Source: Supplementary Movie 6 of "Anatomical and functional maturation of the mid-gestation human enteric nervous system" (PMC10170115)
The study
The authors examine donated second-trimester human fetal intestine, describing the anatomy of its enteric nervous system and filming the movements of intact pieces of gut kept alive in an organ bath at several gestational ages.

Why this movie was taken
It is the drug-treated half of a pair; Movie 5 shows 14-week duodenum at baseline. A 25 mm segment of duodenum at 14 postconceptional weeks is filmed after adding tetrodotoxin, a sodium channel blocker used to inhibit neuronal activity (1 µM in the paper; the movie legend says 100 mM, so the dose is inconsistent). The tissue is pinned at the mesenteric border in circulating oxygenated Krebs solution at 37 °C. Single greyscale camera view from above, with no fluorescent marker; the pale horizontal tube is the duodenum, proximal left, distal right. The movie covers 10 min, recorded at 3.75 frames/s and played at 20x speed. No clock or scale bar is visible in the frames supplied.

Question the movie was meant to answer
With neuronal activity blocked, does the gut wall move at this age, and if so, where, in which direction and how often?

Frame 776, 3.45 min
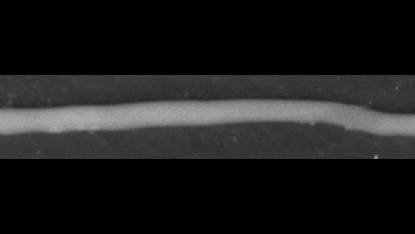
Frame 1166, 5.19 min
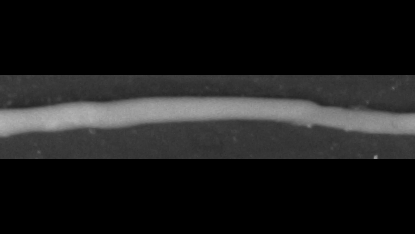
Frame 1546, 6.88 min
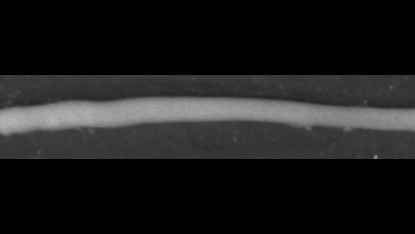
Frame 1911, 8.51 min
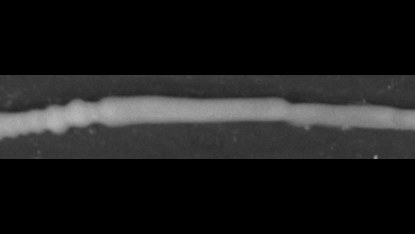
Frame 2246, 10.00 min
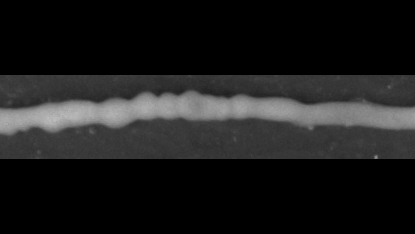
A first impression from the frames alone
The place that stops proximally moving waves later becomes their apparent source. Seen: from about 4.85 to 6.3 min proximally travelling dents pile up as a sharp shoulder near the first tag and go no farther. From about 8.45 min a train heading proximally appears just proximal to that same tag. Inference: this may be one fixed functional boundary, where block gives way to breakthrough as the middle becomes excitable, and not a new pacemaker. Waves could still come from the distal end, being hard to see in the already slim wall and obvious only on entering the wide wall; shallow distal ripples are present at 8.51-8.57 min. This would change the earlier reading of an internal initiation site. The wall also looks slightly darker beyond this region in early frames, so a local anatomical difference is possible.

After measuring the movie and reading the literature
A wave-stopping spot in fetal gut becomes a source
In one piece of 14-week human fetal duodenum filmed with nerves blocked, small contraction waves from the far end first die out at one spot; later a wave gets past it, and for at least several beats a wave source then sits about a millimetre beyond.

At 14 weeks the human duodenum makes small ring contractions that do not need nerves. The question was whether the spot at the first distal tag is a fixed boundary that distal waves later break through, or a real local source. No experiment here can test cause: there was no cut, no calcium or voltage map and no histology at the tag. The one requested test that could be run, a fixed phase relation between distal ripples and the proximal train, found no consistent locking (2 of 18 comparisons, low power).

The stop is seen in one bout, 4.9-5.5 min. Ripples travel proximally beyond the tag, and their edge amplitude falls to the resting floor within about 1 mm; brightness fades over a longer distance. The later part of the described pile-up is mostly a standing bend.

The breakthrough is seen once. From 8.0 min small waves start near the second tag, their proximal arm moves at about 0.36 mm/s, and the first large ring leaves the first tag at about 8.45 min. So hidden distal ripples do precede the first visible ring.

A local source is then seen for several beats. Waves leave a point about 1 mm proximal to the tag in both directions in 3/5, 5/5 and 4/5 beats by brightness, top edge and diameter. In quiet windows the same test gives 2/18, 5/19 and 1/16, so the top edge is the weaker witness. After 9.25 min only diameter keeps the source (4/5; others 2/5 and 1/5).

The baseline film of the same piece has the stronger record: 29/30 beats by brightness and by diameter, 21/30 by top edge, at 4.65-8.4 min, with the apex 1.6-2.1 mm proximal to the same tag. In the next 13 beats only 4, 3 and 1 do so. The source is therefore recurrent but temporary, and nerve block is not required. The baseline block is mostly at the second tag, and ignition there is nearly simultaneous with the arriving front, so triggering is inferred only. The wall dims at the tag in both films; this could be anatomy, mesenteric remnant or pinning.

The paper reports initiation points and plots this pair in Fig. 2c, including the distal apex, but not the block or breakthrough. Chick work already describes preferred origins, self-localising sources and suppressed latent rhythms. This is a new case of a known kind in one specimen. Cutting just distal to the tag, calcium imaging across it and KIT staining would decide.

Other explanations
1. Independent local source, distal arrival a coincidence (about 25%). For: near-simultaneous start in Movie 5; no consistent phase locking; the focus at x=70-90 ignites without visible distal input. Against: distal front arrives at ignition in 2 of 2 films, but two events cannot exclude chance.

2. Mechanical restraint by a pin or mesenteric remnant hides the waves at the tag (about 15%). For: tissue is pinned at the mesenteric border; the shoulder is partly a bend; brightness does not stop sharply. Against: the tag moves with the tissue, and the middle is silent in edge and brightness signals before ignition.

3. Pure breakthrough, the whole later train arriving from the distal end (about 5%). For: proximal ripples at 8.0-8.5 min; the late windows (after 9.25 min drug, after 8.4 min baseline) do not show a clear interior apex in brightness or top slope. Against: both-way emission in 29/30 early baseline beats and 3-5 of 5 early drug beats; no consistent phase relation.

4. Tetrodotoxin effect: not required, since the source is also in baseline Movie 5.

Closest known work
Nearest: PMC11903454 (opened at passages), chick caecum: every region has a latent rhythm suppressed by passing waves, and waves can vanish part-way. Same: silent stretches able to become sources, waves dying part-way. Differs: sources unmasked by cutting, chick caecum.

PMC8874353 (opened at passages): preferred origins of bidirectional waves in chick gut. Differs: tetrodotoxin spread the origins; here the neighbourhood persists in one specimen.

PMC9465477 (read in full): stochastic smooth-muscle model localising sources, which drift or vanish, without pacemakers. Same: explains persistent and drifting sources. Differs: no block or invading front in the model.

PMC5319669 (opened at passages): wave nucleation and annihilation in chick gut.

PMC4740389: abstract opening only, not opened. Roberts 2010 (fetal mouse ripples): seen only as a citation in the review file.

Left as new: in one human specimen, a stop site and a later source lying side by side, the source recurring there before and after nerve block.

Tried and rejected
Raw top-edge kymographs: dominated by whole-segment sway. Single-pixel nearest-peak lags: wrap at half a period, inconclusive. Distal-end direction after 9 min: signals conflict. Direction at x=316-343 after 8.6 min: mixed across signals. Baseline distal zone x=350-385 before ignition: no net direction, 49-51% of frames proximal. Frequency differences between zones: below resolution. First-threshold arrival times: contaminated by sway, used only as a caveat. Top-slope apex test alone: 4 of 8 false positives in one quiet window. Phase locking: 6 of 36 comparisons over both films at p<=0.05, scattered, no claim. My earlier wording of '7/7 by every signal' and 'a persisting source' was narrowed: the baseline apex is lost in most of the last 13 beats.

